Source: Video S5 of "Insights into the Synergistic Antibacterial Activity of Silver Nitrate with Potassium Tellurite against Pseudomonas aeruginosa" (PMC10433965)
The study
The authors treat the bacterium Pseudomonas aeruginosa with silver nitrate, potassium tellurite, or both, and study the bacterial response. They also place the nematode Caenorhabditis elegans on the same compounds, or on the antibiotics gentamicin or ciprofloxacin, to see how an animal tolerates them.

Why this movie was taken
It belongs to a set of five, one per treatment. This one should be the control group, given phosphate-buffered saline (PBS) and no metal or antibiotic. Four to six synchronized L2 larvae were put on each agar plate and followed for 5 days, recording live worms, motility (head swings, body bends), body length and width, and offspring. The view is a round light-microscope field with no fluorescent marker; colour and brightness differ between the first and last frames, so it may join several clips. Pink arrows in the first frame were added and are not explained. Day of filming, frame interval and scale are not given.

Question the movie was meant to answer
What do the number, size, movement and offspring of the worms look like under this condition?

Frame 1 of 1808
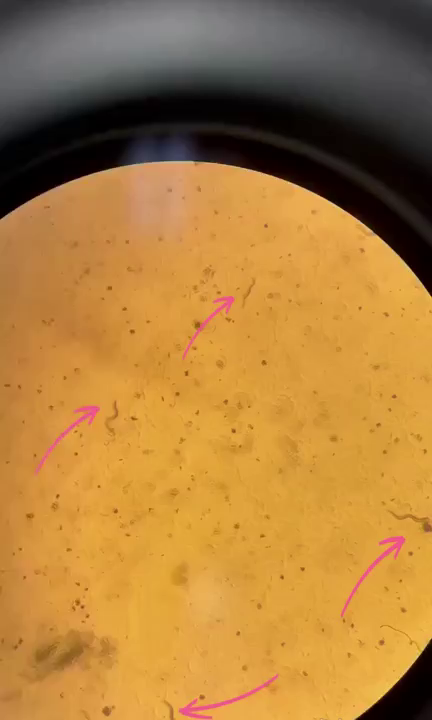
The system is a small population of *Caenorhabditis elegans* on agar, probably the PBS control, where growth, movement and breeding should proceed without metal or antibiotic stress. Each worm is a fluid-filled tube under a flexible cuticle. In this species, excitatory cholinergic and inhibitory GABAergic motor neurons contract the muscle on one side while relaxing the other, and the resulting body wave pushes against the agar. The pharynx pumps in bacteria, which fuel the moults from L2 through L4 to adulthood; at 20 °C each larval stage lasts about 8–12 hours (PMC3699835), so fed L2 larvae become adults in roughly one to one and a half days, and hermaphrodites then lay self-fertilized eggs. Worm number, length, bending and offspring therefore report survival, feeding, neuromuscular function and fertility together, and this plate sets the baseline for the treated ones.

At this moment four slender worms, each picked out by an added arrow, lie well apart. At least three hold the shallow S-curves of a crawling animal, which suggests muscle tone and live worms, though one frame cannot show movement. Their similar, slight build would suit larvae, but stage is uncertain without a scale or day. A thinner curved line near the right edge could be another worm, a track or a fibre. The scattered dark specks could include eggs, but debris or bacterial clumps are equally possible, so reproduction cannot yet be judged.

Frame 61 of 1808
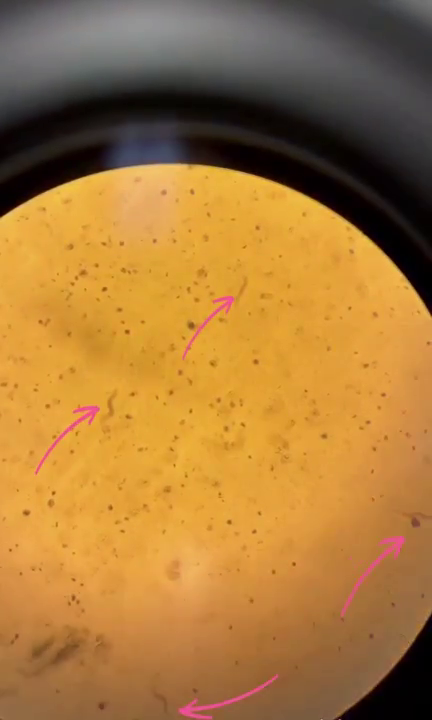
The worms are alive and at least two are crawling, so neuromuscular activity is already driving body waves along whole animals. After allowing for the small drift of the whole field, the worm at the right edge has slid past the dark speck beside it. It lay mostly to one side of the speck and now spans it, a shift of perhaps half a visible body length. That fits an undulatory wave pushing against the agar, though its direction cannot be called forward or backward because the head is not resolved.

The left worm goes from a hooked posture through a straighter one to a shallow S, and while it re-bends it slides lengthwise by about a third of its body relative to nearby specks, leaving behind a small clump that its hooked end had touched. This is slow travel, not bending in place. The lowest worm also edges farther into view, by perhaps a fifth of a body length, while the upper worm hardly shifts. Such uneven activity is common, since worms alternate between crawling and pausing, so stillness here is not evidence of harm. The thin curved line drifts with the agar and keeps its shape, making an inert strand or track more likely than an active worm. Growth and offspring cannot be judged from this interval.

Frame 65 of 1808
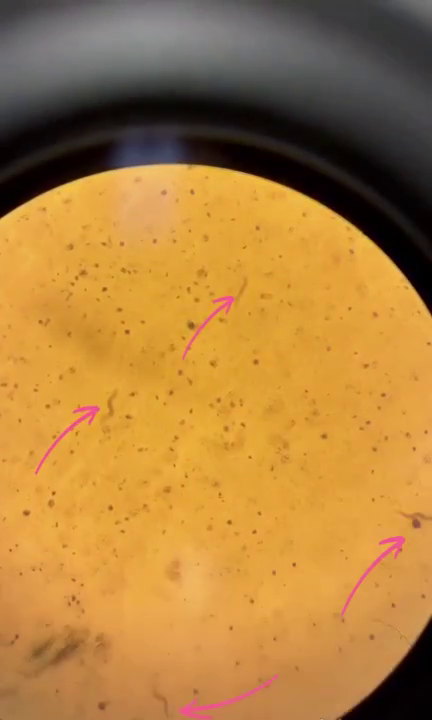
The worms hold their postures over this very short interval, with no clear new crawling or bending. The left worm keeps its shallow S, the upper worm stays nearly straight, and the lowest keeps its gentle curve. The worm at the right edge still spans the dark speck, with about the same length of body on the visible side, so its earlier slide has not measurably continued. Its bend looks crisper mainly because that side of the field has brightened, which should not be read as stronger muscle contraction.

Four frames probably cover only a small part of a crawling cycle, since *C. elegans* on agar typically takes a second or more per body wave. The stillness therefore says nothing against healthy motor function. The thin curved line is now easier to see but holds its shape, which fits a fibre or track, though a resting worm is not excluded.

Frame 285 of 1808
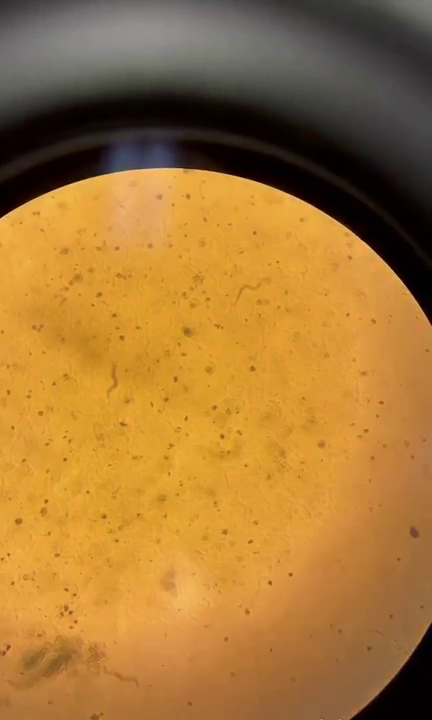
The worms keep crawling and most now travel farther, so their motor circuits can keep body waves running along the muscle for many cycles. An on-screen label now confirms the control plate on day 1.

Relative to nearby specks, the lowest worm advances steadily by more than a body length, ending beside the dark clump. The left worm keeps re-forming its S-curve and progresses by nearly one more body length in the direction it was already sliding. The upper worm starts later: it stays almost straight for the first third of the interval, then bends one end over into a longer wave reaching toward the right while its other end is drawn up a little, so it has begun to crawl. It also looks longer, probably because more of it has come into focus or emerged from the agar and because its tip runs onto a fuzzy dark patch, since growth would be far too slow. The right-edge worm slides out of view about midway while its speck remains, so three visible animals means departure, not death.

The worms may be searching for food, but feeding is not resolved. The thin curved line stays put, which strengthens the reading of an inert strand or track.

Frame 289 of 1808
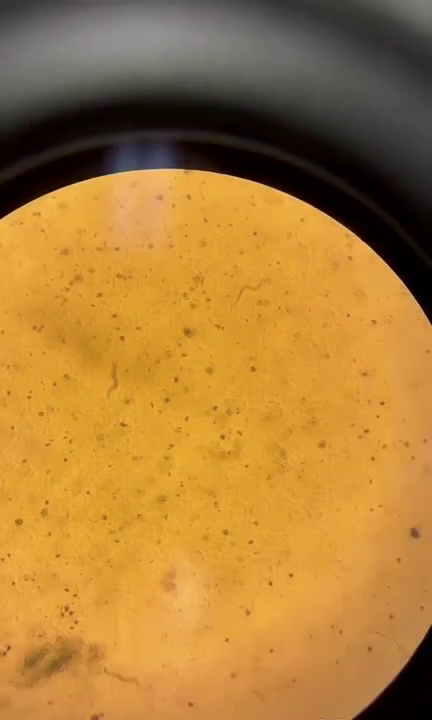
The three visible worms show no measurable bending or travel over these four frames. The upper worm keeps its long wave, the left worm its S-curve, and the lowest its gentle bend beside the dark clump, all in the same place relative to neighbouring specks. Because the interval is probably only a small part of one body wave, this does not show that the crawling seen just before has stopped. Body-wall muscle probably still holds these bends, but a still posture cannot separate slow crawling from a brief pause.

The fourth worm has not come back into view beside its speck. The thin curved line shows up again as one continuous, unmoving strand as that side of the field brightens and sharpens, so its earlier broken look was not a change in an animal, and a fibre or track remains the likelier reading. Nothing here bears on growth or offspring.

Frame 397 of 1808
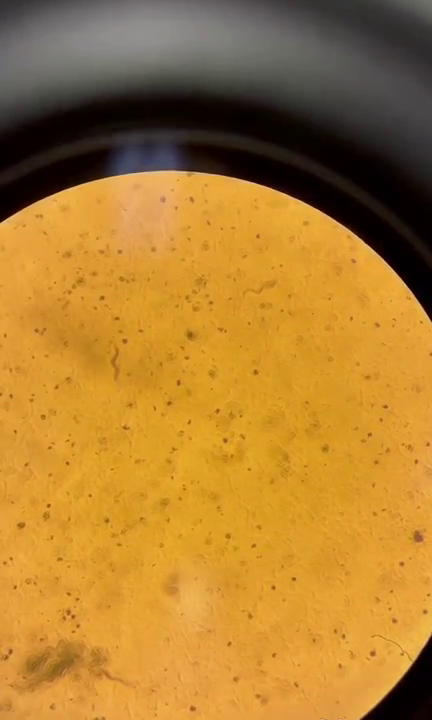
The left worm is crawling again, so its motor circuit is still sending bends along the body after the short still spell. After allowing for the slight drift of the field, it slides lengthwise by roughly half a body length, and its leading end draws level with a small speck it was well short of before. The advance is gradual and the S-curve persists while the body moves through it, as expected when muscle on the two sides contracts alternately and the cuticle grips the agar instead of slipping.

The upper worm advances much less: its steeply bent end is drawn up into a flatter wave as the body edges toward the right, probably slow crawling along its own path. The lowest worm stays at the dark clump and shifts at most slightly toward it; shelter or food there is only a guess. The fourth worm has not reappeared, and the thin curved strand still does not move. No offspring can be identified.

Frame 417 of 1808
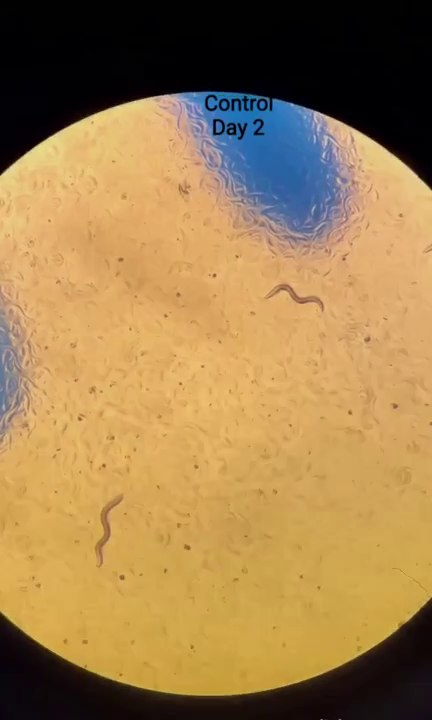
The worms have probably grown a great deal since day 1, as expected when larvae feed and moult without metal or antibiotic. The on-screen label now reads control, day 2, so this is a jump between clips. The two clear worms are roughly twice as long as those just seen, and visibly thicker. The illuminated field is similar in size, but a change of objective cannot be excluded. Doubling would fit growth from L2 toward late larva or young adult, which takes about a day or more at 20 °C in other work.

Within this clip, both worms hold their S-curves with no clear travel, too briefly to judge motility. Part of another worm may lie at the right edge; two in view does not mean deaths. Eggs or young cannot be told from the textured agar.

The thin strand keeps its place in the field across days, so it is probably a fibre in the optics, not on the agar as I suggested. The ragged dense patches are unexplained, perhaps pen marks on the plate.

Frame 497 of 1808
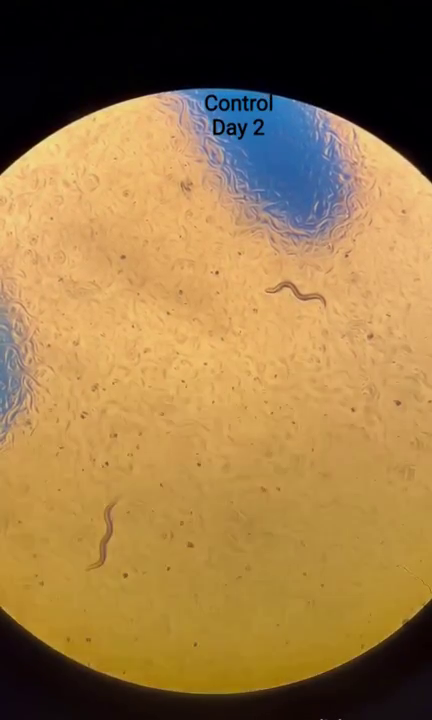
The day 2 worms are still driving body bends, but slowly. The lower worm creeps lengthwise by roughly a sixth of its body. Relative to nearby specks, its lower end gradually curls outward while its tapered upper end is drawn along behind, as expected when a wave of muscle contraction pushes a worm over agar. The direction suggests the lower end is the head, although no pharynx is resolved.

The upper worm mainly re-bends one end, which lifts and flattens slightly while the rest hardly moves. That could be a small head swing, or tail adjustment if this is the rear end. Slow movement would fit feeding, since *C. elegans* in other work slows on bacteria, but food is not identifiable here; a pause or moulting lethargy is also possible.

The possible worm at the edge is no longer seen, and view drift alone could explain this. No small self-moving bodies appear, so there is no sign of hatched offspring.

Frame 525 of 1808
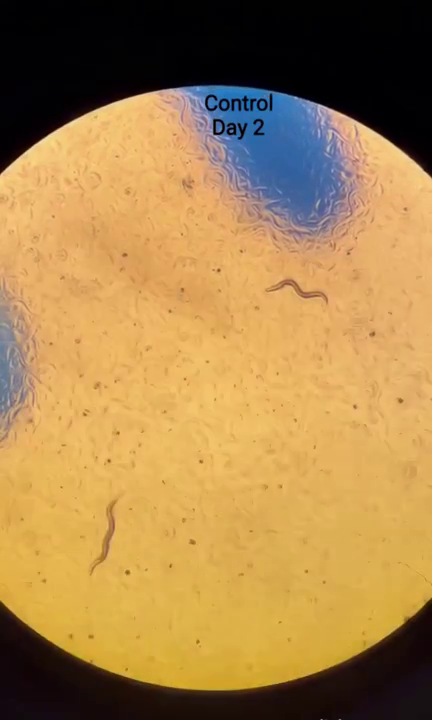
The lower worm is now bending one end with almost no travel, so its motor neurons are driving local muscle rather than a wave along the whole body. Its lower end first holds the outward curl. Then, over the second half of the interval, it gradually swings back into line with the body, a shift of about a tenth of body length relative to nearby specks, while the middle barely moves. This looks like a small head swing, which fits my earlier guess that the lower end leads. In *C. elegans*, the head and neck muscles can bend partly independently of the rest, letting a worm probe the agar while staying in place. A tail adjustment is not excluded.

The upper worm keeps its S-curve, with no shift clearly beyond view drift. Slow feeding, pausing and moulting lethargy all remain possible. Its crisper outline at the end comes with brighter lighting, not a change in the body. No hatched young are identifiable.

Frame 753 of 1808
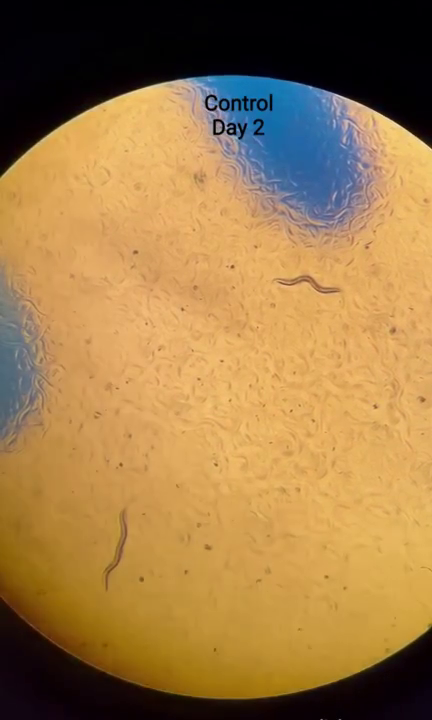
The two day 2 worms are still sending slow bends along their bodies, enough for a little creeping and local probing. Relative to nearby specks, the lower worm advances about a tenth of its body length toward its lower end. Its upper end follows and the lower tip re-curves, adding some support to the guess that the lower end is the head.

The upper worm, nearly still before, now re-bends both ends. The end facing the middle of the view first hooks, then opens and extends, while the opposite hooked end gradually flattens later. The body edges by about a tenth of its length toward the end that moved first as its main bend shifts the other way along it. That pattern suggests weak forward crawling with a small head swing, although head and tail are not resolved.

Continued bending argues against complete lethargic quiescence, leaving slow feeding or dwelling as possible explanations; L4 larvae in other work also pass through spells of quiet wakefulness, in which bends arise without directed travel (PMC3699835). Neither growth nor moving offspring can be identified.

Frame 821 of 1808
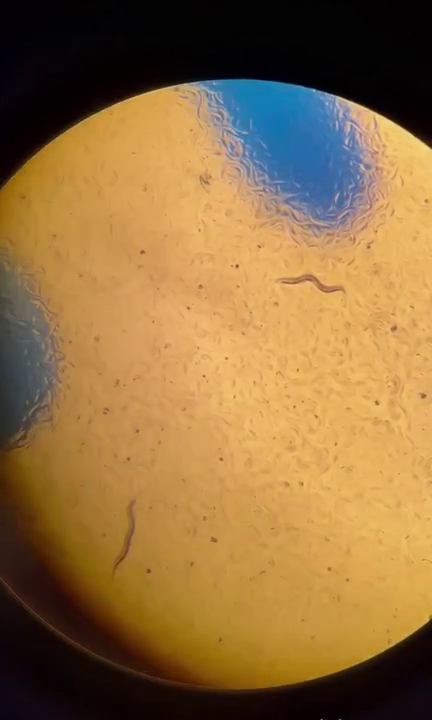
The two day 2 worms are almost at rest: both hold their bends with no clear travel, so the slow creeping seen before has paused. The upper worm keeps its asymmetric wave in place relative to nearby specks, with only a slight flattening of one end that is hard to separate from small changes in image scale.

The lower worm holds its S-curve for most of the interval. Late on, its lower tip appears to draw back by at most about a tenth of body length while its upper end stays put. If real, this is probably a small head swing or local re-bending rather than a reversal, which would move the whole body. It adds nothing to the guess that the lower end is the head, and spreading shadow makes the tip harder to read.

Such pauses fit dwelling on food, but feeding is not resolved. The day label disappears by the end, yet the same specks and postures show this is still the same scene. No moving offspring are identifiable.

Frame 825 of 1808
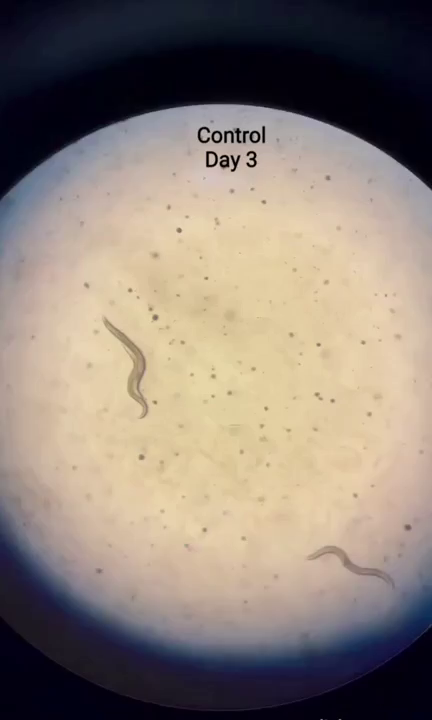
The worms have probably kept growing into late larvae or young adults, as expected for fed, unstressed animals: the label now reads control, day 3, so about a day is skipped. Two outlines are visible, roughly a quarter to a half longer than the worms on day 2. The left one is also about twice as thick, but a light seam runs along its middle, so it is probably two worms lying closely side by side and not one very stout animal. In other work, *C. elegans* thickens as the intestine stores fat and yolk and the gonad expands, but neither organ is resolved here, and a different objective remains possible, so growth is uncertain. The lower-right worm is a single slimmer body.

The worms hold bent, muscle-supported postures, but this clip has only just begun, so movement cannot be judged. Some round specks are about the size expected for eggs beside an adult, yet similar specks lay on the plate earlier, so debris is likelier. No young worms are identifiable. The ragged dense patches are gone, probably because another area is in view.

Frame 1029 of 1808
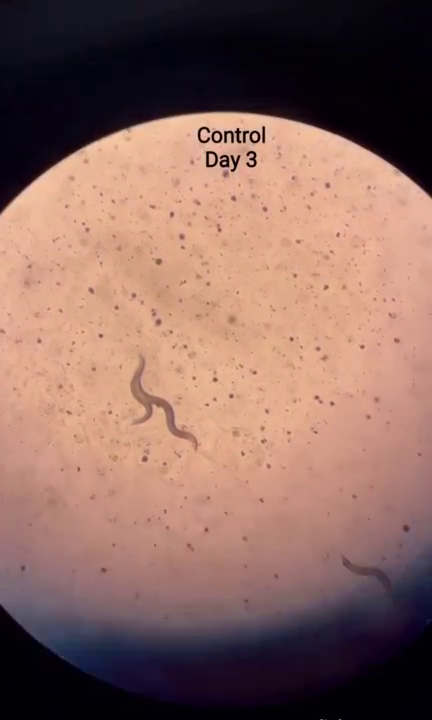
One worm is crawling away from another lying alongside it, so at least three animals are visible and the motor circuits still support travel on day 3. A second lower end slips out from the side of the left pair and lengthens steadily, while the pair's upper end is drawn down by roughly half a body length relative to nearby specks, part of it a fine pale point that looks like the leaving worm's tail. The emerging worm keeps an S-curve as it slides, as expected when muscle waves push against the agar. Its partner is not still: early on it swings its lower end out to the other side by about a quarter of a body length, then draws it partly back, so it re-bends in place without leaving. The overlap could be chance or a shared food patch; mating is unlikely, since males are rare in self-fertilizing cultures.

The slimmer worm flattens its bends and advances about a third of a body length toward the edge of the view, where shadow then hides its leading end. Faint curved marks resolve as lighting and focus change, but they stay still, so they are probably crawling tracks; hatched young remain unconfirmed.

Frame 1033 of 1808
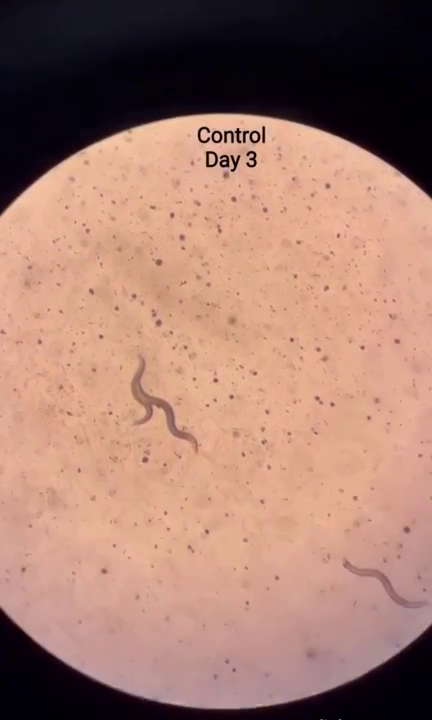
The worms have not measurably moved over these four frames, and the new view of one body comes from the shadow lifting, not from growth or crawling. The slimmer worm's upper end stays put beside the same specks, while its previously hidden half is now visible as a continuous S-curve ending in a fine taper near the edge of the view. That intact, smoothly bent body suggests preserved muscle tone, though a still posture alone cannot prove it.

Its length and width look close to those of the worm that crawled away from its partner, which fits similar growth in a synchronized group. In *C. elegans* the tail usually narrows to a finer point than the head, but both ends are too poorly resolved to say whether its earlier slide was forward or backward.

The overlapping pair holds its forked arrangement, and no eggs or hatched young can be identified.

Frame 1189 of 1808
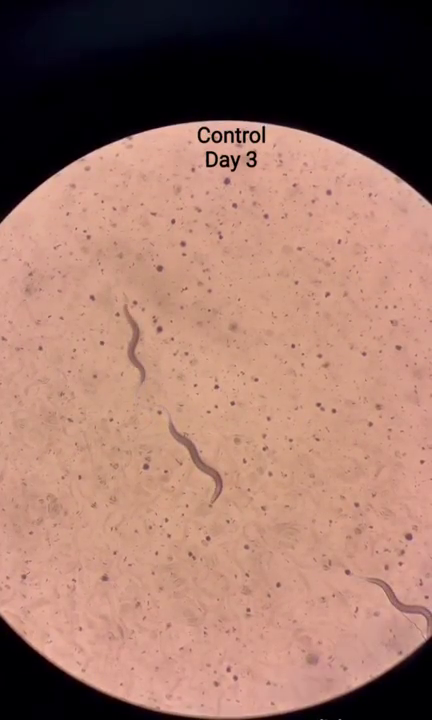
The overlapping pair has finished separating because both worms now crawl, in opposite directions, each driven by its own body waves. This confirms two individuals, the lower one roughly a fifth longer, with no visible lasting attachment. The lower worm leads: it continues the slide it had already begun, advancing by roughly 40% of a body length relative to nearby specks. Its partner, nearly still at first, withdraws its forked lower end and then speeds up, moving about two-thirds of a body length the other way. Contact may have helped trigger that departure, but ordinary roaming explains it equally well.

The third worm slides about a quarter of its length toward the edge of the view, uncovering a dark speck beneath its trailing end. This end and the lower worm's trailing end now draw out into fine, pale points, probably tails, which favours forward crawling; the opposite taper I noted earlier was probably partly shadow. Focused views show more faint curved marks, but they stay still, so tracks remain likelier than hatched young.

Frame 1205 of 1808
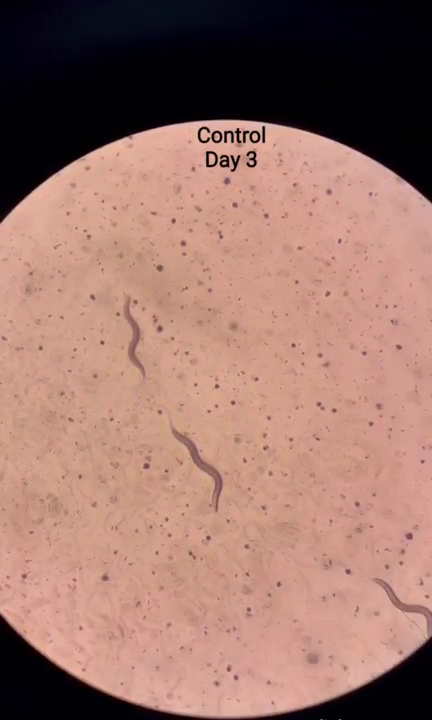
All three day 3 worms are still crawling forward, but by small steps, so each body wave is only partly completed over this brief interval. The lower worm combines a slight advance with a swing of its leading end. That tip first points back toward the left side of the body, then straightens and extends by somewhat under a tenth of body length past a small speck, while the fine trailing end follows slightly. With the tail probably at the other end, this looks like a head swing, produced by neck muscle contracting on one side and relaxing on the other to steer the next bend.

The worm at the edge of the view slides a few percent of its length outward in the same direction as before. Its fine pale trailing point fades almost at once as shadow crosses, too fast for real withdrawal, so that tail identification is less secure. The upper worm also inches farther away from its former partner. No moving offspring are identifiable.

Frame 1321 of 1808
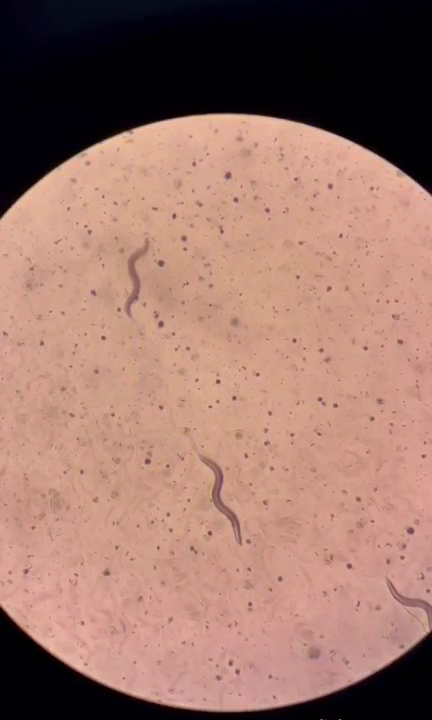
All three day 3 worms keep crawling, so the motor circuits are now completing the body waves that were only partly seen in the last interval. The upper worm advances about two-thirds of its visible body length relative to nearby specks. Its leading tip swings to one side, then the other and back again, while the bends pass rearward through the body, as expected when alternating contractions of the neck muscles start each new bend.

The lower worm swings its tip outward early, straightens and slides roughly 40% of a body length, more slowly toward the end. The edge worm creeps outward only slightly.

Pale points travel behind the two separating worms, supporting tails at their rear ends and forward movement. A fainter line lengthens along the path behind the lower worm, probably a groove pressed into the agar, which strengthens the track reading of the other faint marks. The worms share no visible rhythm, and no moving offspring are identifiable.

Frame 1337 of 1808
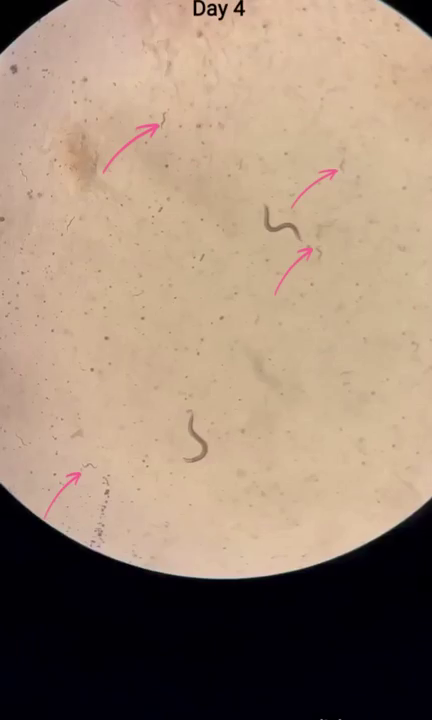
The founders have probably bred by now: the label reads day 4, after another jump between clips, and four tiny curved bodies picked out by arrows lie among two full-bodied worms. Each is roughly a quarter to a third as long as the large ones, a ratio that would suit young larvae, probably L1, beside an adult. The timing also fits other work at about 20 °C, where L2 larvae become egg-laying adults in about two days and eggs hatch within a day. If so, gonad, self-fertilization and embryonic development all worked on this plate. Movement is not yet testable, so the faintest marks could still be debris, as could the row of dark specks, although eggs are possible.

The large worms look about a third shorter than on day 3. Fed adults should not shrink like this, and the gentamicin-treated worms of the same series look shorter by a similar fraction between the same two days, so lower magnification on day 4 is likely, which weakens my earlier growth estimates between days. A blurred, elongated shape between them may be another worm below the focal plane.

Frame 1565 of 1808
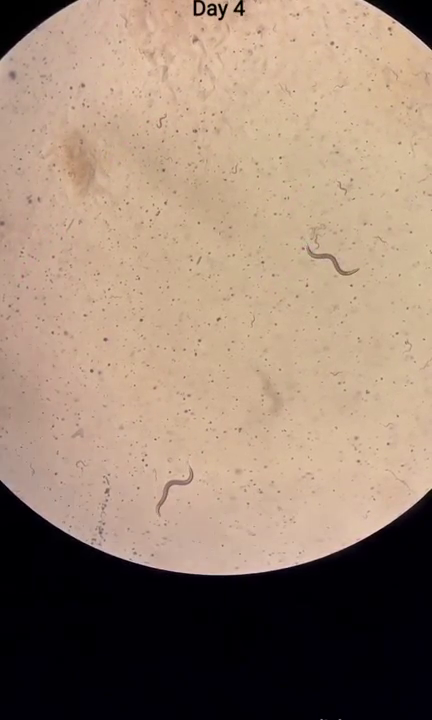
The founders are still strong crawlers on day 4, and their likely offspring now behave like living larvae. Both large worms travel close to a full body length relative to nearby specks. The upper one passes over the spot where a tiny body was marked. The lower one slides steadily, then hooks its leading end to one side before continuing, probably a head swing steering the next wave.

The marked tiny body beyond the upper worm shifts gradually by most of its own length, and once focus sharpens at least seven others, several of them unmarked, crawl a short way or change their curve while the specks around them stay fixed. Such self-driven bending favours hatched larvae, indicating that eggs were fertilized and embryos developed. More tiny curved bodies become visible, but through sharper focus, not a burst of hatching. The newly marked short, straight body stays still, so debris is possible there.

The blurred elongated shape re-bends and creeps while sharp specks stay put, supporting a third large worm at another depth. The surrounding specks are too numerous and uniformly spread to be called eggs.

